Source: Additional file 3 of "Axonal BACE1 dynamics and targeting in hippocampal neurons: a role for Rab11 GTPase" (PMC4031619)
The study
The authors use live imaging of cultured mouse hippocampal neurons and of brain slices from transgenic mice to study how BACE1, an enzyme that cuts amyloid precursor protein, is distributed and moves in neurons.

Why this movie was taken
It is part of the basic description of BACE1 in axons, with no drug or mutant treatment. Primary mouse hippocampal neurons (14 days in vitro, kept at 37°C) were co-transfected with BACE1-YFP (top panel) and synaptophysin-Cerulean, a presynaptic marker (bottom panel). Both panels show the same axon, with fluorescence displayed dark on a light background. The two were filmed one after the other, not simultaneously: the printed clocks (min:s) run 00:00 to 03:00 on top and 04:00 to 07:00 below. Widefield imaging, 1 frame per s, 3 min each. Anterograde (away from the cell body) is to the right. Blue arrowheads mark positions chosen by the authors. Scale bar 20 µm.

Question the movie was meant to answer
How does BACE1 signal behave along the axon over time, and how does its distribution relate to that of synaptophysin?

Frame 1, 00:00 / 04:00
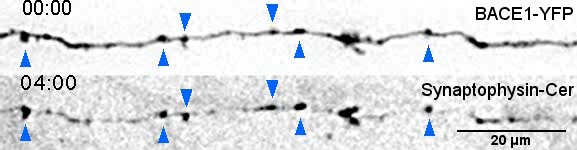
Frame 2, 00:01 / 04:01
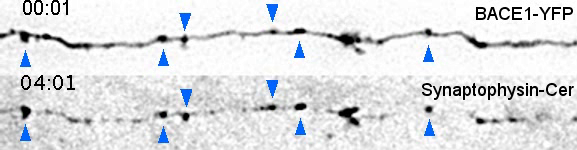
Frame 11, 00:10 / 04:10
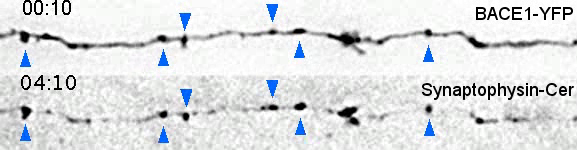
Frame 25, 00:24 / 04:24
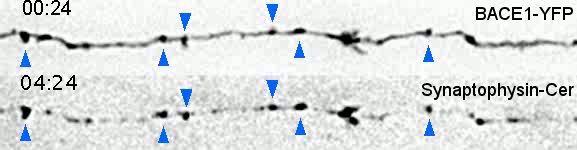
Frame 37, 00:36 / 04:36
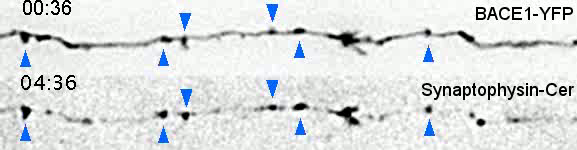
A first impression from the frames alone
The most mobile dense bodies of both proteins use the same unmarked site. Seen: BACE1's largest moving body starts at the bend, goes to the last marked bouton, returns by about 01:57 and is still at the bend at 03:00. One minute later the synaptophysin recording begins with its large, later mobile, punctum at nearly the same place. Inference: this may be one shared, unanchored presynaptic-type package, with BACE1 concentrated in a mobile vesicle pool or orphan site rather than in a separate carrier. Sequential filming cannot show this, and two unrelated cargoes could simply share a parking place created by the bend.

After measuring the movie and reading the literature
BACE1 shuttles near a wandering synaptic vesicle cluster
In one axon, part of a bright BACE1 mass leaves a bend, visits the neighbouring synapse-like site and returns, and a synaptic-vesicle cluster filmed a minute later sits about 1.7 µm away, but the two were never filmed together, the match is no closer than chance allows, and the authors' own figure already plots both movements and marks the bend.

The decisive test, filming BACE1 and synaptophysin together, cannot be run here, so the proposal of one shared package is untested. The evidence is one BACE1 round trip at one site in one overexpressing axon. Of the three other movies opened, none carries a synaptic marker.

The motion is real. After straightening the axon and registering the panels, BACE1 at the bend covers slope and foot. A portion moves retrogradely about 7.8 µm to the last marked bouton at 0.11 µm/s, arriving near frame 93, and returns to the slope by frames 118-127 at 0.31 µm/s. Summed signal stays nearly constant as it passes between segments, so this is transport rather than focus or bleaching.

Two parts of the description need correcting. First, BACE1 does not leave as one body: x 470 keeps more than twice the signal of the distal axon while the mobile part is away. Material splits off and merges back. Second, the places are neighbours: BACE1 ends on the slope, and synaptophysin starts at the foot, 1.7 µm distal. That is unremarkable. Random positions fall as close to a strong BACE1 peak 35% of the time and to any peak 63%, and the bend punctum ranks 18th of 25 synaptophysin peaks for alignment with BACE1. The punctum then drifts about 2.1 µm distally, slower than BACE1 and never towards the last bouton.

Some evidence favours a common site. Figure 4D's still shows synaptophysin on the slope over dense BACE1, with an arrow on it, and variability along the axon correlates between channels (r=0.30), though brightness alone could contribute. The figure's kymographs already plot the BACE1 trip and the synaptophysin drift. The text discusses stationary colocalisation only. The kymographs are mirrored relative to the movie yet carry the same anterograde label.

My reading, at about even odds, is a loosely held site with both proteins, which BACE1 carriers leave and rejoin; its presynaptic nature is inference. The mobile part is more likely an endosomal or tubulo-vesicular carrier, since the paper shows BACE1 moving with Rab11b, but my own file 4 axon kymograph showed no clear Rab11b partner for the fast tracks. Chance or bend geometry remains a serious rival.

The nearest paper is the source itself. Mobile synaptophysin clusters are known, as is BACE1 in vesicle-rich areas and vesicle fractions. What remains is a small detail, splitting and re-merging with an offset, in one event. Interest is low.

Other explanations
1) One shared unanchored package moving as a unit (first reader), about 0.12. For: overlap in the Figure 4D still; both channels most variable at the bend. Against: the BACE1 trip of 6-8 µm at 0.11-0.31 µm/s has 0 counterparts in 3 min of synaptophysin filming at this site, which shows 2.1 µm at about 0.035 µm/s; BACE1 splits, so it is not one package; 1.7 µm offset. Not excluded, because filming was sequential.
2) The mobile BACE1 is an endosomal or tubulo-vesicular carrier, distinct from synaptic vesicles, docking at such a site; about 0.6 for the identity of the mobile part, compatible with the best explanation. For: the paper's simultaneous imaging shows BACE1 moving with Rab11b in dendrites and partly in axons (Figure 5; axon M coefficient 0.38). Against: no endosome marker here; in my crude file 4 axon kymograph the fast BACE1 tracks had no clear Rab11b partner, although the legend says these carriers contain both, and the paper says an axonal subset may be Rab11-independent.
3) Unrelated cargoes near each other through bend geometry or chance, about 0.35. For: the random match rates and the rank of 18 of 25. 12 of 13 strongly variable BACE1 sites lie within 1.7 µm of a synaptophysin peak, but so do 74% of random positions, so that count carries little weight. Against: direct overlap in the figure still.
4) Focus, drift or bleaching, under 0.03 for the motion. Against: conserved total while the signal passes along the axon.
Rivals 1 and 3 and the best reading compete; rival 2 concerns the mobile part only.

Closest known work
Nearest: PMC4031619 (source; opened, text and Figures 4 and 5). Same axon, both trajectories plotted, bend arrowed as colocalised. Left over: only that BACE1 splits from and rejoins the bend, and the 1.7 µm offset, neither discussed in the passages read.
PMC3753469 (opened, passages): BACE1 colocalises with synaptophysin in fixed brain; immunogold over synaptic-vesicle-rich areas, vesicles called likely endosomes; no motion.
PMC4172690 (opened, passages): BACE1 in synaptic vesicle fractions; no live imaging in the passages read.
PMC3512030 (opened, passages): mobile, splitting synaptophysin-GFP clusters in GABAergic axons; cites Krueger 2003 (not opened) for mobile orphan release sites; no BACE1.
PMC5132087 (opened, passages): BACE1-mCherry moves with KIF1A and independently of NMNAT2 and mitochondria; a search for synaptophysin returned no passage.
PMC3847064 (opened): abstract on BACE1 in recycling endosomes.
PMC7578807 (not opened, search abstract): recycling vesicles make about 1 µm actin-based bouts.

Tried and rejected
Fixed-band kymographs cut the axon off at the bend and hid the trip; a ridge finder with wrong y limits failed; both were replaced by a path-following kymograph, which recovers stationary boutons and thin carriers. Exact coincidence: rejected (1.7 µm offset). A match closer than chance: not supported. Counting mobile peaks with an automatic tracker: unreliable for faint peaks, kept only as an upper bound. Focus or bleaching: rejected. The bend as an unmarked site: rejected by Figure 4D. Matching the still to a movie frame: failed.

